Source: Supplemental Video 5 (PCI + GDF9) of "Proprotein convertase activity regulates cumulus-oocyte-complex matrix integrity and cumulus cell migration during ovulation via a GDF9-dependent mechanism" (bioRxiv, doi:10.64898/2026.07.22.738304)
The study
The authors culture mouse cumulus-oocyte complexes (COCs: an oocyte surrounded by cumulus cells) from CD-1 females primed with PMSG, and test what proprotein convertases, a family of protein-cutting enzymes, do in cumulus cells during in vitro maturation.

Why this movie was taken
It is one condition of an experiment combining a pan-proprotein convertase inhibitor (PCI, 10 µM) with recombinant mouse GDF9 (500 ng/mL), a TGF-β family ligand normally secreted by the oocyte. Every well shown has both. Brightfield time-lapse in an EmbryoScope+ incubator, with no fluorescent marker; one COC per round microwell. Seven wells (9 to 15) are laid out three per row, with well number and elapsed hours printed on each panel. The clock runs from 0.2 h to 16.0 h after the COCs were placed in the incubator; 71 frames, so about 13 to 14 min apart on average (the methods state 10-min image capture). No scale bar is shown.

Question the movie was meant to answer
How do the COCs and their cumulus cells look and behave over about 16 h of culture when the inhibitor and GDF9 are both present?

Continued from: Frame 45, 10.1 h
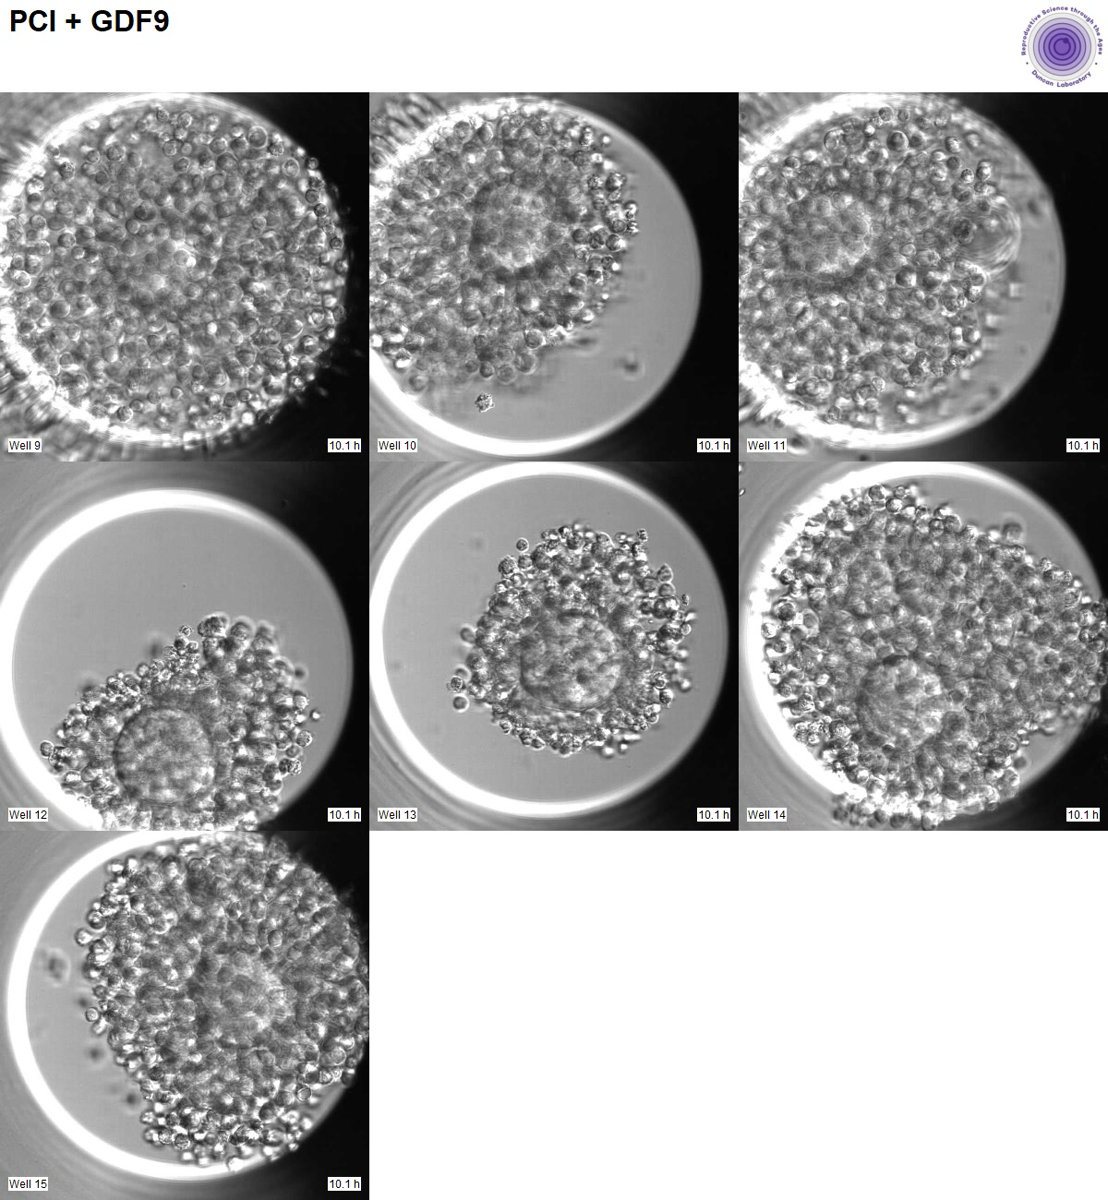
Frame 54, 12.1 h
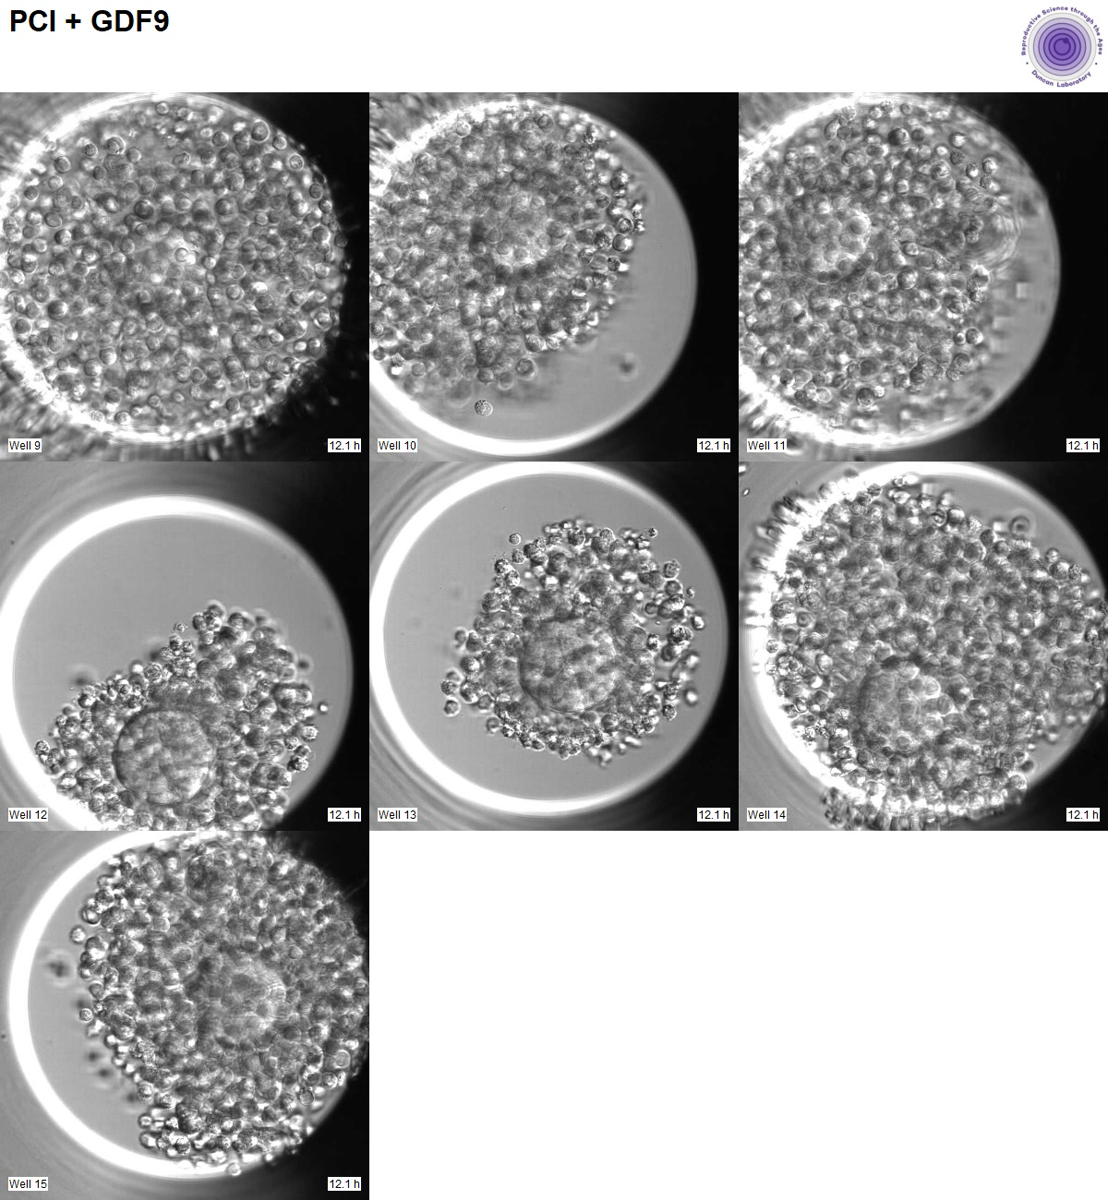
Expansion continues slowly in the large complexes, with cumulus cells loosening inside masses that have little room left to spread, while the two thin-cumulus complexes are still growing. In wells 9 and 11, cells look rounder and more evenly spaced while their outer limits barely move, as expected if matrix is still accumulating and cells are giving up their remaining long contacts. In well 14, the cells pressed against the wall progressively blur into streaks along its bright rim, so the mass is probably being pushed up the sloping side. Swelling may therefore be continuing out of the focal plane, where this view underestimates it.

Wells 12 and 13 each gain a further tenth or slightly less in area as their cells drift apart, and gaps open between single cells in well 13. Nearly all stay with the complex, so something still links them. Wells 10 and 15 are nearly static, although free floor remains beside them, so the wall alone does not explain their slowing; matrix production may be falling off.

The detached cell below well 10 regains a round outline but is granular inside, so decline remains plausible though unproven. No polar body is evident.

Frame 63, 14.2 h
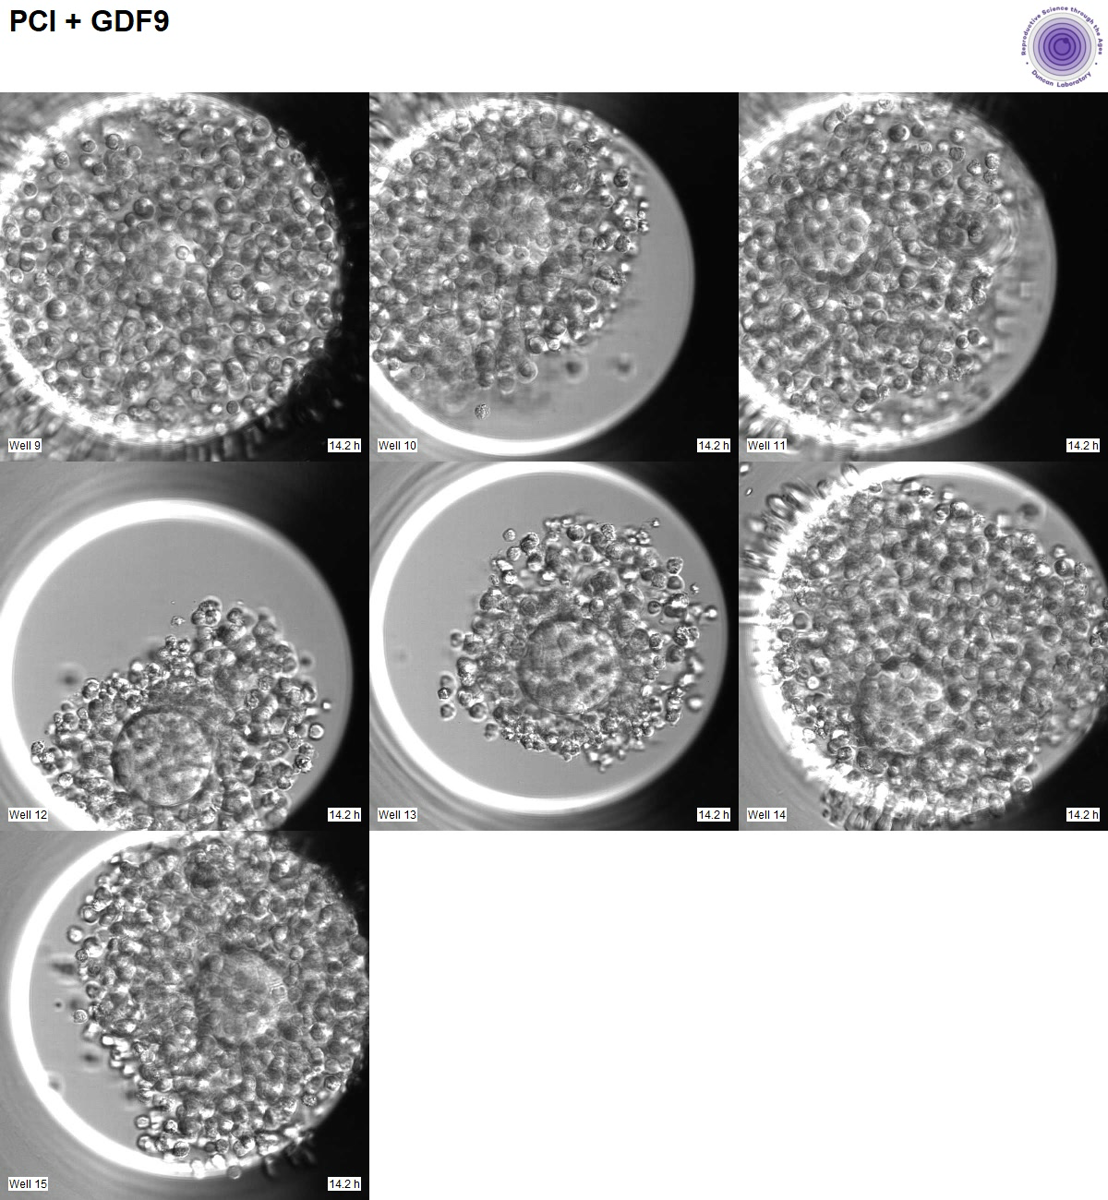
The expanded cumulus masses have nearly reached a plateau in the focal plane and, importantly, they are holding together, while well 14 still pushes outward. Its cells at the wall become longer, more radial streaks beyond the bright rim, which fits the earlier idea that the mass is being pushed up the sloping side. Wells 9, 10 and 11 hold their outlines and cell spacing, so matrix is probably being retained, with production slowing or the wall limiting further swelling. Well 15 changes little, apart from a few cells pressing against the wall at its lower edge. In the study's inhibitor-only movie, expansion looks similar up to about 12 h, but over this same interval cells leave the mass in several wells and spread across the well floor. No such dispersal occurs here: the floor beside wells 10 and 15 stays almost bare.

Thin-cumulus wells 12 and 13 continue to widen, by about another twentieth in area, as their rims become more irregular. Some cells there look bubbly, with small fragments nearby, so blebbing or early death is plausible, though no viability marker can confirm it. The detached cell below well 10 is smaller and rough again, which favours decline. No polar body is evident beneath the overlying cells.

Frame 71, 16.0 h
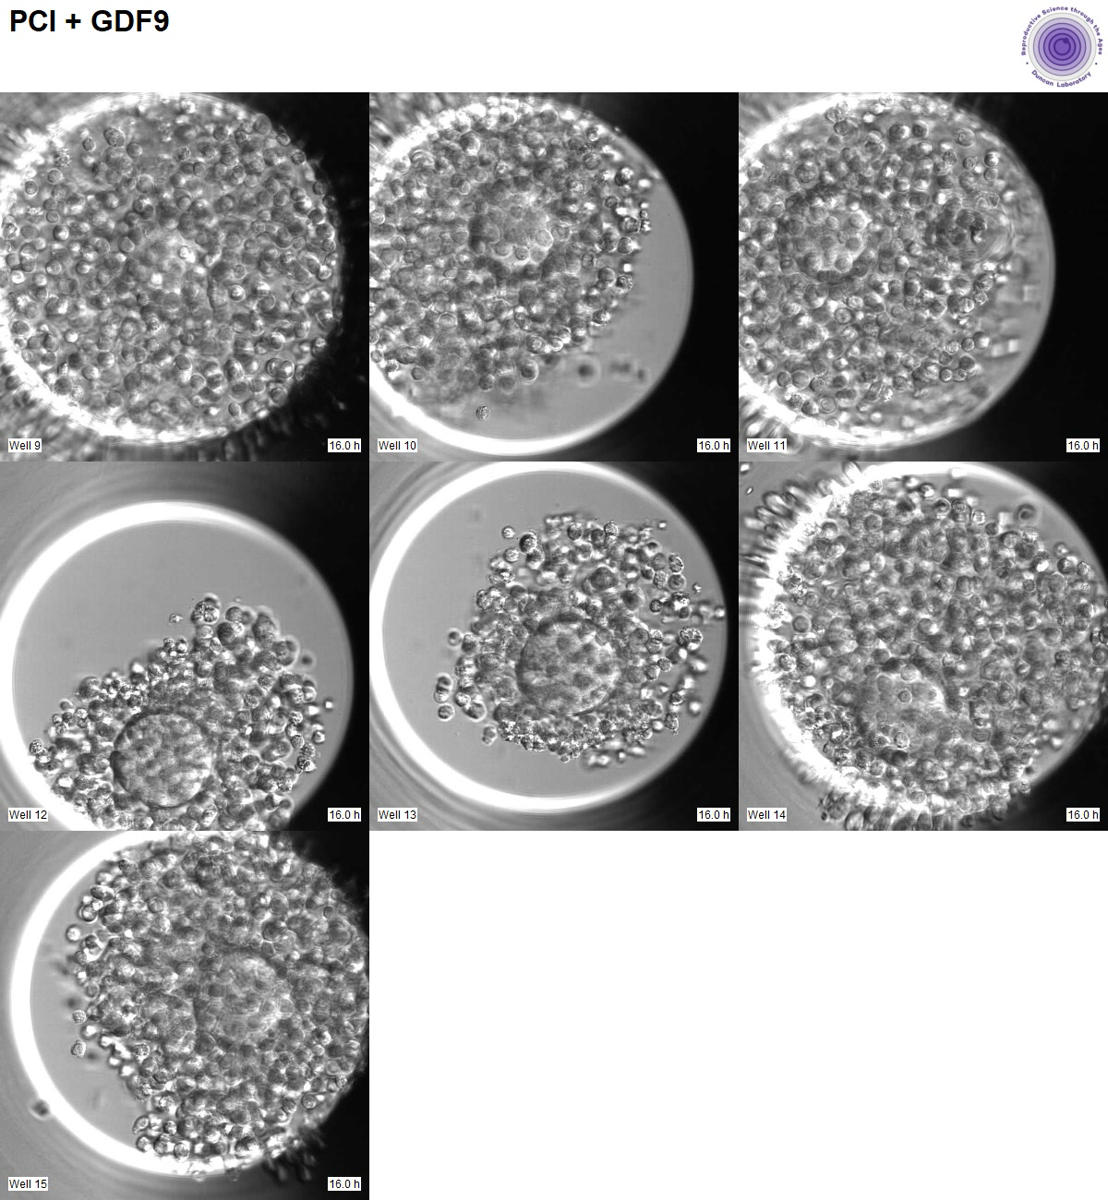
The expanded complexes have settled into a plateau and remain intact: wells 9, 10, 11 and 15 keep nearly the same outlines and cell spacing, and even well 14 now advances little, its streaks at the wall hardly lengthening. The matrix is probably being retained as synthesis wanes, though confinement by the wall could also hide further swelling. By this time all eight wells of the inhibitor-only movie have lost their outline to cells spread over the floor, so the late stability here is the clearest difference from inhibitor alone. A cobblestone of cumulus cells still covers the oocytes in wells 10 and 11, so the innermost layer remains close to the zona even though the outer cells have loosened. Below well 10, a few more blurred bodies appear, probably cells or fragments leaving the mass.

In wells 12 and 13, rim cells remain irregular and bubbly and the outlines grow by only a few percent. These complexes end as thin but real expansions: well 13 covers nearly half as much area again as at the start. Over 16 h, then, cumulus expansion proceeded in all seven complexes with inhibitor and GDF9 together, strongly in five and late in two, without collapse. With no polar body visible under the cells, completion of meiosis stays unresolved.

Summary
Each oocyte is enclosed by cumulus cells. In COCs generally, these cells respond to oocyte-secreted GDF9 and FSH- or EGF-like signals by making hyaluronan, which takes up water and spaces them apart. At 0.2 h the complexes were compact, and a nucleolus-like body in several oocytes indicated prophase arrest; it was gone by about 1 h in wells 10, 11 and 15, so meiosis had probably resumed. By 2.1 h margins had smoothed with little swelling. Expansion was evident by 4.2 h, clearest in well 9, and ran through the full depth by 6.2 to 8.0 h, when cells lay in radial rows in wells 9 and 11. Well 9 had nearly filled its microwell by 8 h and well 14 met its wall by 10 h, as separate round cells replaced the rows. Growth then slowed to a plateau at 14 to 16 h, with the masses intact.

Thin-cumulus wells 12 and 13 started late, after 4 h. Well 13 first tightened slightly, then ended about 45% larger in area than at the start; well 12 grew by a comparable amount, through an uneven, scattered rim. The other five roughly doubled their visible area or more.

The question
The movie answers the descriptive question clearly for cumulus cells and only partly for whole COCs. With inhibitor and GDF9 present, all seven complexes expanded, five into broad, coherent masses, and none fell apart by 16 h. The 0.2, 4.2 and 8.0 h frames show onset and spread, while 12.1 and 16.0 h show slowing and stability. Walls and cropped panels limit measurement of final size.

Alone, the movie cannot show what GDF9 did, but the companion movies can. With inhibitor alone, COCs also expand until about 12 h; then, between about 12.5 and 16 h, cells in all eight wells leave the mass and cover the well floor. Vehicle wells, with or without GDF9, do not show this dispersal. The inhibitor's visible harm is thus late loss of cohesion rather than failed onset, and added GDF9 goes with its prevention, consistent with the authors' reported rescue. Matrix itself is inferred from cell spacing and cohesion; polar body extrusion, cell viability and the completeness of convertase block remain unresolved.

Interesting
1. GDF9 may matter most for keeping the matrix. Inhibitor-only and inhibitor-plus-GDF9 complexes look alike during swelling and part only after about 12 h. GDF9 might sustain synthesis or cross-linking of hyaluronan, or restrain its breakdown. Cross-linking is essential generally: mice lacking intact inter-alpha-inhibitor proteins form no stable cumulus matrix (PMC5796229). Confidence in the difference is high, in the mechanism low; add GDF9 at 0, 6 or 10 h, and measure hyaluronan, its cross-linking and matrix stiffness.

2. Starting state may predict response. Wells 12 and 13 began with thin cumulus and already-rounded marginal cells, and expanded least and last. Thin, scattered complexes also occur among vehicle wells, so this need not be an inhibitor effect. Too few cells might limit matrix production. Confidence is low with two complexes; sort COCs by cumulus thickness and measure expansion, *Has2* and viability.

3. Radial rows preceded scattered round cells in wells 9 and 11 (6 to 12 h), yet cumulus cells still overlay the oocytes in wells 10 and 11 at 16.0 h. Inner cells might stay tethered to the zona while matrix separates outer layers. Vehicle wells keep similar overlying cells, so blocked convertase proteolysis is not needed to explain them. The sequence is fairly clear, its mechanism uncertain; image membrane-labelled cumulus and hyaluronan in three dimensions, with gap-junction dye transfer.

